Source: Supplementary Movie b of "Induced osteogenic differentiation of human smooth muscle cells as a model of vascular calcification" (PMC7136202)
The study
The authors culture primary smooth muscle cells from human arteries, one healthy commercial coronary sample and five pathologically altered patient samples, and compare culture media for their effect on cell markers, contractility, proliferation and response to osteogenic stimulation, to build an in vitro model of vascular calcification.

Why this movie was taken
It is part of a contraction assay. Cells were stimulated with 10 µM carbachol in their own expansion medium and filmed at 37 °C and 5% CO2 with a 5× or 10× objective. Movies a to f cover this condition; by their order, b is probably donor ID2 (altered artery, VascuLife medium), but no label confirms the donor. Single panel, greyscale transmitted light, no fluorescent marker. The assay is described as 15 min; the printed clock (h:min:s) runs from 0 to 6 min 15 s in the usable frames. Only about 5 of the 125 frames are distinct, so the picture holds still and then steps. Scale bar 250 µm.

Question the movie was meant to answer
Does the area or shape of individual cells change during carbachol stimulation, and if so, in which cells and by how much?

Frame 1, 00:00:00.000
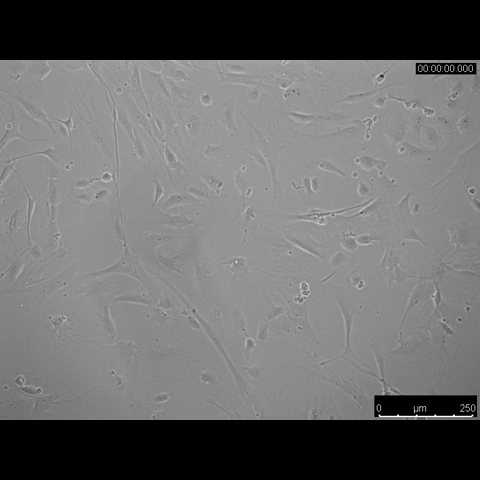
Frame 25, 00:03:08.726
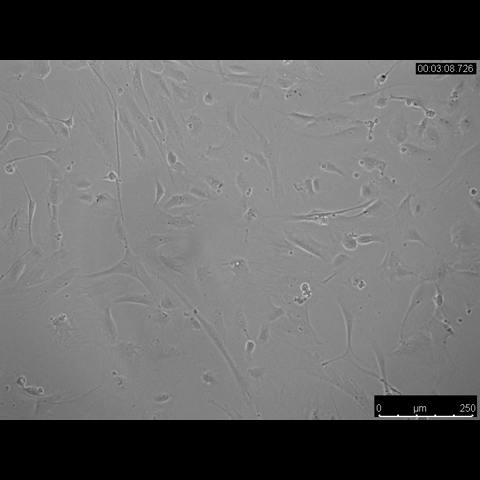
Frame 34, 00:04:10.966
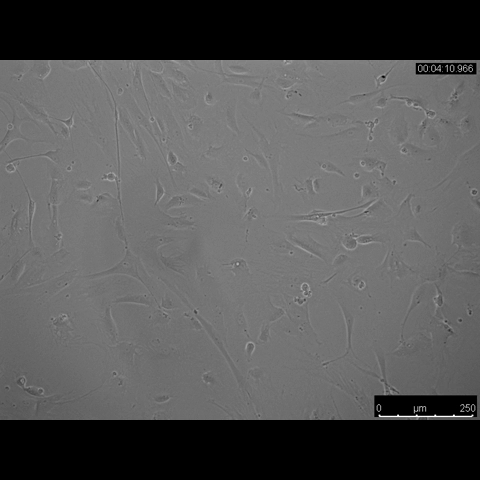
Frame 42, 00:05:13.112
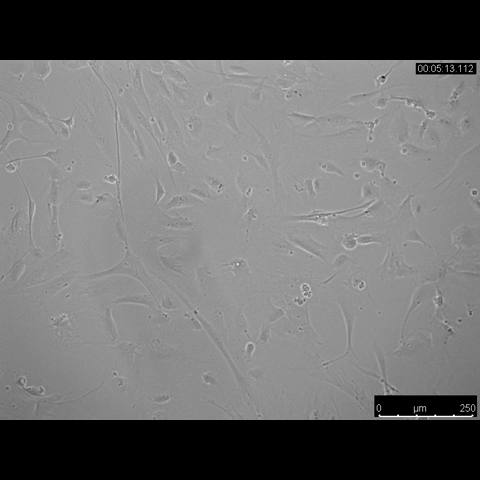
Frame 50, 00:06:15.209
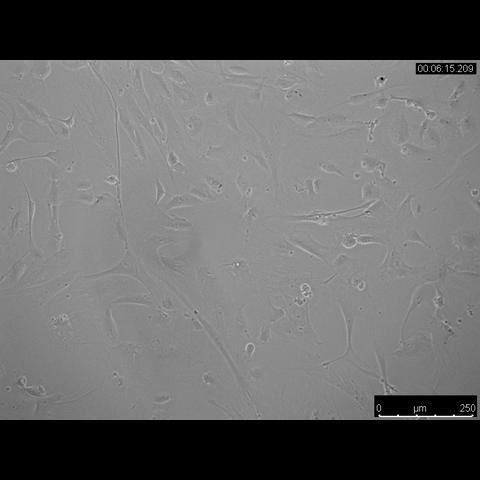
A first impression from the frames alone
Area is lost by single cells letting go at different times, not by a population-wide contraction. Frames and earlier notes show retractions at 1:04-2:06, 3:08-6:15, 5:13-6:15 and, from the notes on later frames, 8:19-9:22, 11:26-12:28 and 13:30-14:33. Long spindles keep their end points throughout. Established: agonist-evoked calcium and shortening in responsive smooth muscle normally begin within seconds to minutes. Inference: adhesion failure or ordinary migration sets the timing of area loss more than a shared drug signal does, so a mean area readout would hide both the rare large losses and any isometric force.

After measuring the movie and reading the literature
A few cells pull in at different minutes
In one dish of artery muscle cells filmed with a stimulating drug, nine visible pull-ins by single cells were spread over six of fourteen one-minute intervals, and of the three cells the paper outlines there, one pulled in early, one gradually and one only in the last minute; whether the drug caused any of them is untested.

What cannot be decided comes first: no vehicle, pre-drug or atropine movie exists, and neither force nor adhesion was recorded. The cause of the changes is therefore untested. Cell area could not be segmented reliably, and the long spindles were judged only by eye.

What is seen is timing. The movie holds 15 images a minute apart, to 14:33. After drift removal most of the field is still and a few cells pull in an edge. I counted 9 retractions, 8 abrupt, in 6 of 14 intervals; three intervals hold two each. They persist, are local and miss the brightness dips. Across 32 discrete loci of all kinds, peaks do not cluster (p=0.43) and activity does not rise together (p=0.30), although the first minute has the most peaks, 6. Patches that could still be fitted end at median scale 0.998 (n=38), with errors of about 1%; an artificial 3% shrink was recovered. The fit drops the cells that changed most, and patches below 0.95 rise from 2% to 18%.

Other movies limit the claim. Of 5 opened, a, g and h show shared timing, g and h partly from settling or debris; c and f do not. Movie a is borderline after correction, although its flow also peaks at 3-5 min. Stable patches shrink 3-4% in a and f but not c. Since f shrinks without shared timing, asynchrony alone does not disprove contraction. The finding holds for this ID2 movie and not for the assay.

The useful result is in Fig. 3a. The supplement names b as ID2, and the spacing of the outlined cells places the panel in this movie. Of its 3 cells, one lost its tip at 1:04-2:06, one shortened mostly gradually, and one moved its left edge 12 px in the final minute, after a smaller change at 8:19-9:22. The before/after pair hides this.

I favour local edge release or migration (about 60%) over delayed drug responses in single cells (about 30%); the two can overlap. PMC8830533 already states that area change on plastic or glass reflects membrane retraction, and PMC6449838 shows single-cell spread and fluctuation with medium alone. New here is only the timing in one movie. Tracking every cell with vehicle, carbachol and carbachol plus atropine would decide.

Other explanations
1. Carbachol-evoked contraction or tension-triggered release with variable delay per cell (about 30%; overlaps with the best guess). For: a and f shrink in the same assay; slow rise of shrunken patches in b. Against: no shared onset detected in b; median scale near 1. Not excluded.
2. Early contraction largely before or during the first frames (about 5%). For: 6 of 32 peaks and scale 0.990 at 1 min. Against: back to 1.0006 by 3 min; f shows the same first-minute dip, which focus or settling could give. The timing of drug addition relative to clock zero was not found.
3. Rounding or death of poorly attached cells (part of the rest): could fit 2 of 9 events (left-edge and refractile cells); no viability marker.
4. Focus, brightness or repeated-frame artefact (below 3%): events are local and persist, and none of the 9 coincides with the dips at 4:10 and 10:20.

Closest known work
Nearest: PMC8830533 (opened). Isolated vascular smooth muscle cells lose area with angiotensin II or carbachol on 12 kPa gels; atropine blocks it; on plastic or glass, area change is said to be driven by membrane retraction rather than contraction. This already covers the central caution.
PMC6449838 (opened): single-cell area-change histograms 30 min after endothelin-1, fluctuation with medium alone, and heterogeneity that manual low-throughput assays overlook.
PMC5385055 and PMC7979631: abstracts only; smooth muscle migration with a retracting rear, and single-cell traction in aneurysm.
Left as new: only the minute-scale timing of 9 retractions in one donor's movie and of the 3 cells behind the ID2 panel of Fig. 3a. Five literature searches; absence in print is not proven.

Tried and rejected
Large first-minute change in unregistered frames (correlation 0.558) was drift: 0.907 after registration. Texture-threshold areas rejected as unreliable in both directions. T's dark-mask area jumped late by merging with its neighbour, so only the tip position was used. Whole-field scale from flow alternates with focus or brightness and was not used. Rejected as a rule for the assay: 'no population contraction', because a and f shrink. Not counted as retractions: (310,57) protrusion, (365,131) spreading or turning, (111,115) sliding bead-like cell. Not run, for want of calls: spindle tip tracking, per-cell counts in other movies, movies d, e, i, j, a direct statistical comparison of b with a.

